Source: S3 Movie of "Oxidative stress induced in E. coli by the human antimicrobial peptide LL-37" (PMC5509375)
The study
The authors flow antimicrobial peptides, mainly the human peptide LL-37, over live Escherichia coli in a microfluidic chamber. They use single-cell fluorescence to follow membrane permeabilization and test for oxidative stress.

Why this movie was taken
It follows two dyes in the same cell. One wild-type (MG1655) E. coli cell, growing with oxygen at 30°C, is shown in two side-by-side fluorescence panels. Left, green: CellROX Green, a membrane-permeable dye that fluoresces once oxidized and bound to double-stranded DNA. Right, red: Sytox Orange, a DNA stain that reports when the cytoplasmic membrane lets it through. Flow of 4 µM LL-37 (the minimum inhibitory concentration with oxygen), 2.5 µM CellROX Green and 5 nM Sytox Orange starts at t = 0. The printed clock runs from -5.0 to 29.9 min; exposures are 50 ms, one cycle every 6 s. No scale bar is mentioned; camera pixels are about 0.11 µm at the sample, but whether the movie was resized is not stated.

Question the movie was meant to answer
Does the signal of each dye change after the peptide is added, and if so, when, where in the cell, and how do the two compare in time?

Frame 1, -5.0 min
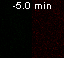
The system is a single *E. coli* cell growing with oxygen. Its chromosome lies in a cytoplasm enclosed by two barriers: a cytoplasmic membrane, which carries the respiratory chain and holds the proton gradient, and an outer membrane faced with anionic lipopolysaccharide. From other work, aerobic cells constantly make a little superoxide and hydrogen peroxide as flavoenzymes pass electrons to oxygen by accident; the respiratory chain is probably not the main source in steadily aerated cells, and scavenging enzymes hold peroxide near 50 nM (PMC11495604).

LL-37, a cationic, amphipathic helix, is known to bind lipopolysaccharide, cross the outer membrane and then attack the cytoplasmic membrane. The two dyes probe different consequences. CellROX Green can enter an intact cell but needs both oxidation and DNA to shine, so it reports oxidant chemistry reaching the nucleoid. Sytox Orange is kept out by an intact cytoplasmic membrane, so its DNA signal reports that this barrier has failed. Their order will show whether oxidation precedes or follows the breach.

Five minutes before the flow begins, no cell can be picked out by eye in either panel. The cell area is only marginally brighter than its surroundings in the CellROX channel, presumably from the cell's own flavins, and this faint glow sets the baseline. Because neither dye nor peptide has arrived, the near-darkness cannot yet demonstrate an intact membrane or low oxidant levels; the cell is presumably healthy, but almost invisible here.

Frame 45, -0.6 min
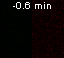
The cell did not visibly change in the 4.4 minutes leading up to peptide arrival. Averaged over many cycles, the CellROX channel holds a very faint, even rod, presumably the cell's own flavins, which keeps the same brightness throughout; the Sytox channel holds no trace of the cell. The baseline is therefore stable, and slowly accumulating autofluorescence is unlikely to explain a later rise. The even rod also shows that this glow comes from the whole cytoplasm and not from the nucleoids.

This stretch does not test whether the illumination itself causes oxidative stress, because light-generated oxidants would go unreported without CellROX present. The cell is probably still respiring and elongating, but growth over so short a time is slight: the length of the faint rod does not change measurably. The peptide and both dyes are due in about half a minute.

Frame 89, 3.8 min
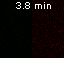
The cell has now spent nearly four minutes under LL-37 flow without a detectable response from either dye: the faint autofluorescent rod in the CellROX channel has not brightened above its level before flow, and the Sytox channel shows no trace of the cell even when many cycles are averaged. With both dyes now flowing, this darkness carries more meaning. The cytoplasmic membrane is probably still keeping Sytox Orange off the chromosome, and too little CellROX has been oxidized and bound to DNA to be seen. The roughly 38 imaging cycles since flow began have also not produced visible CellROX oxidation, so illumination alone is not quickly generating a signal.

The lag probably reflects peptide building up on lipopolysaccharide and working through the outer membrane. In other cells given this dose, growth stops within about 2 min and the cell then shrinks slowly as LL-37 gains access to the periplasm, before the cytoplasmic membrane opens (PMC6338858). Neither dye reports these steps, so "no signal" does not mean "no attack". CellROX uptake by this cell could also still be limiting, and at 5 nM Sytox a small or very recent leak could go unseen.

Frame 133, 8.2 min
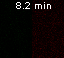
The cell still shows no detectable response after 8.2 minutes under LL-37: its faint autofluorescence in the CellROX channel is unchanged since before the flow, with no concentration on nucleoids, and the Sytox channel remains at noise. The cytoplasmic membrane is therefore probably still excluding most Sytox Orange, and CellROX oxidation remains too low to see.

The longer silence makes slow delivery a weak explanation. In another cell from this study, given the same peptide and CellROX, dye signal in the surrounding medium rises within about a minute of starting the flow and the cell begins to brighten by about 2 min. Here arrival and uptake are not measured directly. The silence also argues against CellROX being steadily oxidized by ordinary metabolism or by the roughly 80 imaging cycles since flow began, at least to a visible level.

A lag this long would fit peptide gathering on lipopolysaccharide until it can cross the outer membrane. At the minimum inhibitory concentration that build-up may be slow and differ between cells, but this step remains a guess because neither dye reports it.

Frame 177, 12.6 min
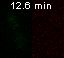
The cell has begun to oxidize CellROX while its cytoplasmic membrane still keeps detectable Sytox Orange off the DNA. The CellROX signal clearly leaves its baseline at about 10.5 min and strengthens through 12.6 min, whereas the Sytox panel stays at random grain. In this cell, then, visible CellROX oxidation precedes any visible breach, though a small leak of 5 nM Sytox could still be missed.

The signal forms two diffuse patches along the cell's length, with a dimmer middle, replacing the even glow of the whole cytoplasm. Because oxidized CellROX shines on DNA, these are probably two nucleoids, as expected in a cell that has segregated its chromosomes. Both patches emerge together, so the change reaches the whole cell rather than starting at one end.

The onset after a long dark lag fits LL-37 crossing the outer membrane and disturbing the respiratory chain, so that electrons leak to oxygen as superoxide; that mechanism is a guess. Alternatively, a peptide-damaged outer membrane may simply admit more CellROX, raising the signal without a comparable rise in oxidants.

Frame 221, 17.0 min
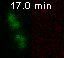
The cell oxidizes CellROX faster and faster on its DNA while its cytoplasmic membrane still shuts out detectable Sytox Orange. CellROX brightens from 12.6 to 17.0 min without a sudden jump, but the climb steepens, its slope roughly tripling between about 13 and 17 min; the Sytox panel stays at random grain. The gap between visible oxidation and any visible breach is now about six and a half minutes, which makes a brief detection delay less likely, although a small leak of 5 nM Sytox could still go unseen.

The signal now resolves into two elongated masses separated by a dim midcell, strengthening the two-nucleoid reading. Each mass looks two-lobed, perhaps because its sister chromosomes are already separating. One nucleoid is about a fifth dimmer in total, but the ratio hardly changes as both climb, so the two respond in step and the dimmer one may simply hold less DNA or dye.

Because the dye accumulates its oxidized form, constant oxidation would give a straight rise. The steepening suggests that oxidant production or dye entry is itself increasing, provided the display is close to linear. LL-37 disturbing the respiratory chain remains a plausible source, but greater CellROX entry through a damaged outer membrane is not excluded.

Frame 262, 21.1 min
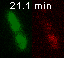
The cell's cytoplasmic membrane now fails, about ten minutes after CellROX oxidation became visible. Sytox Orange is absent through 20.7 min, leaves its first trace at 20.8 to 20.9 min and plainly marks DNA by 21.1 min, so a detectable breach opens within about 0.2 min, in contrast to the gradual CellROX rise. In this cell, visible oxidation therefore cannot result from a detectable Sytox-permeable breach, though smaller leaks remain possible. In other cells LL-37 enters the cytoplasm at the same moment as Sytox (PMC6338858), so peptide is probably flooding in too.

Sytox first appears along the whole of one nucleoid, then on the midcell-facing part of the sister, and is barely detectable beyond. By 21.1 min the first nucleoid is brightest at its midcell-facing lobe, but that lobe was also the brighter one in CellROX and may simply hold more DNA. The steep fall-off across the sister suggests a local breach in the first-stained half, with DNA capturing the dye as it spreads; its exact site, midcell or elsewhere in that half, is not resolved. CellROX had risen in step on both nucleoids, so the one-sided breach was not announced by one-sided oxidation.

CellROX brightens on both nucleoids until its display saturates by about 20 min, hiding later increases. At 21.1 min the Sytox-rich nucleoid looks slightly less saturated, possibly because CellROX is leaking out or being displaced from DNA.

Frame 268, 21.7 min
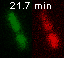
The breach in the cytoplasmic membrane stays open, and Sytox Orange keeps loading onto the DNA. Over 0.6 min the first-stained nucleoid brightens progressively until much of it reaches display saturation. The sister nucleoid fills from its midcell-facing end outward, its far part becoming clearly stained only near the end. A small free dye should cross this cell within seconds, so the lasting gradient supports DNA near the entry site capturing dye that enters slowly from a 5 nM supply. Spread through a shared cytoplasm is the simplest reading, though a second leak in the sister half is possible.

CellROX signal falls as Sytox rises, most clearly on the Sytox-rich nucleoid; the sister remains largely saturated but its bright area narrows. This local match strengthens the earlier hint of loss. Sytox is not needed for such a loss: in another cell from this study, given LL-37 and CellROX alone, CellROX also falls sharply just before and as the cell turns pale in phase contrast, a sign that its contents are escaping. Oxidized CellROX may therefore be leaking out or being displaced from DNA by incoming LL-37, with displacement by Sytox or energy transfer to it adding at most a part. The fall need not mean that oxidation has stopped.

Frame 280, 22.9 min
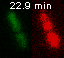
The cytoplasmic membrane stays open to Sytox Orange, and the dye works its way through the sister nucleoid toward its far pole. The midcell-facing lobe of that nucleoid fills to display saturation by about 22.7 min, while its outer lobe brightens but still lags at 22.9 min. The steady advance, with no second bright spot starting at the far pole, supports one entry region in the first-stained half, with DNA slowing the dye's spread.

CellROX signal now falls steadily along the whole cell, and the sister loses much of its saturation too. It persists best toward the sister's far pole, where Sytox is weakest, so the two dyes form roughly opposing gradients. That favours a change spreading from the breach over uniform bleaching. Displacement by Sytox seems unlikely as the main cause, because Sytox is supplied at only 5 nM and a cell treated without it also loses CellROX. Leakage of oxidized CellROX or its displacement by incoming LL-37 fits better: in other work LL-37 accumulates to very high levels inside permeabilized cells and is thought to bind DNA throughout the nucleoid (PMC6338858). Energy transfer to Sytox could still contribute.

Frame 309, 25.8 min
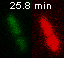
The cell remains permeable to Sytox Orange, which now reaches nearly all of its DNA. The sister nucleoid's outer lobe fills toward the far pole between 22.9 and 25.8 min, leaving only its tip below display saturation, and the dim midcell gap nearly closes in the Sytox panel. Loading the whole cell has taken almost five minutes, which fits scarce dye being captured by DNA as it moves away from a lasting breach. Nothing here suggests effective resealing, though saturation hides the first-stained nucleoid's further uptake.

CellROX loss slows: the first-stained nucleoid dims further until about 24 min, then both nucleoids change little, with the sister still brighter. The remaining dye may be tightly DNA-bound, or slow loss may be offset by continuing oxidation; intensity alone cannot separate these. Both nucleoids keep their separate positions in the CellROX panel, so the breach has not visibly dispersed the DNA or collapsed the cell.

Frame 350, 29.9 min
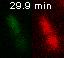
The permeabilized cell now loses Sytox Orange signal. Both nucleoids fade together: their saturated areas begin shrinking by about 26.5 min and keep shrinking, faster in proportion on the sister, which has lost about half of its area by 28 min when the first-stained nucleoid has lost about a third. The first nucleoid keeps a saturated core longest, perhaps because it carried more dye hidden above saturation, and dims clearly by 29.9 min.

Net loss means that bleaching or dye release now outpaces new binding. LL-37 entering through the breach could be displacing Sytox from DNA or changing how the DNA is packed. Resealing is an unlikely cause: in other cells, membranes opened by this dose of LL-37 still admitted Sytox an hour later (PMC6338858). Another cell from this study, stained with Sytox Green without CellROX, also fades slowly after its peak, so the decline does not depend on CellROX; a focus change could contribute here.

CellROX also resumes a slow decline, proportionally strongest on the first-stained nucleoid, without recovering as Sytox fades. This weakens energy transfer as the main cause of its loss and fits leakage, displacement or bleaching. Both nucleoid regions remain recognizable, so the cell has not visibly spilled its DNA. Visible CellROX oxidation still precedes the detectable breach by about ten minutes, but neither dye's later fade measures oxidant levels or membrane repair.

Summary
An aerobic *E. coli* cell scavenges the oxidants its own metabolism makes and keeps its DNA behind an outer and a cytoplasmic membrane. LL-37 is known to bind lipopolysaccharide, cross the outer membrane and then attack the cytoplasmic membrane.

Before flow, the cell gave only a very faint, constant autofluorescence. It stayed at that level for about 10 min under peptide, probably while LL-37 accumulated on and crossed the outer membrane, though neither dye reports that. From about 10.5 min, oxidized CellROX built up on two masses, probably segregated nucleoids, together and at an increasing rate, reaching display saturation by about 20 min. Either oxidant production or increased dye entry could contribute.

At about 20.8 to 20.9 min the cytoplasmic membrane became detectably permeable. Sytox Orange stained one nucleoid first, then spread through its sister over almost five minutes, while CellROX signal fell. From about 26.5 min Sytox also faded on both nucleoids, proportionally faster on the sister. By 29.9 min both dyes were dimmer, yet both nucleoid regions remained recognizable. Neither fade shows recovery.

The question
The movie answers this clearly for one cell. Both dyes respond after peptide addition: CellROX from about 10.5 min, Sytox Orange from 20.8 to 20.9 min, so visible oxidation leads the detectable breach by about ten minutes. The 8.2 min frame shows no response in either panel; the 17.0 min frame shows CellROX on two nucleoids without Sytox. CellROX rises gradually on both nucleoids in step, whereas Sytox appears abruptly on one nucleoid and spreads, with the sister's outer lobe still lagging at 22.9 min. The cause of oxidation is not answered: there is no peptide-free or oxygen-free control, and a small earlier leak could escape 5 nM Sytox. The lead may also depend on the probe. In another cell from this study, carrying the peroxidase APEX2 with Amplex Red, cell-associated resorufin rose only as Sytox Green entered, at about 23.3 min.

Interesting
First, Sytox starts on one nucleoid and loads its sister slowly. This suggests a local, lasting breach, with DNA capturing scarce dye. I am fairly confident of one-sided entry, but unsure of its site: the brighter midcell-facing lobe may just hold more DNA. Labelled LL-37 with an FtsZ marker in many cells, at several Sytox concentrations, would test whether a developing septum is the weak point.

Second, CellROX falls as Sytox arrives, in roughly opposing gradients. Sytox is not required, because a cell treated without it also lost CellROX just before and as it paled in phase contrast. Leakage or displacement by LL-37 seems likely; the timing is clear, the cause uncertain. Imaging less often, and adding LL-37 to purified DNA carrying oxidized CellROX, would separate leakage, displacement and bleaching.

Third, the CellROX rise steepens, its slope roughly tripling between about 13 and 17 min, and it does so equally on both nucleoids although the later breach is one-sided. That fits a cell-wide disturbance, perhaps outer-membrane failure, growing before a local rupture, but display scaling and dye entry could shape the curve. Periplasmic GFP to time outer-membrane failure, in the same cell as CellROX and with oxygen removed as a control, would test it.

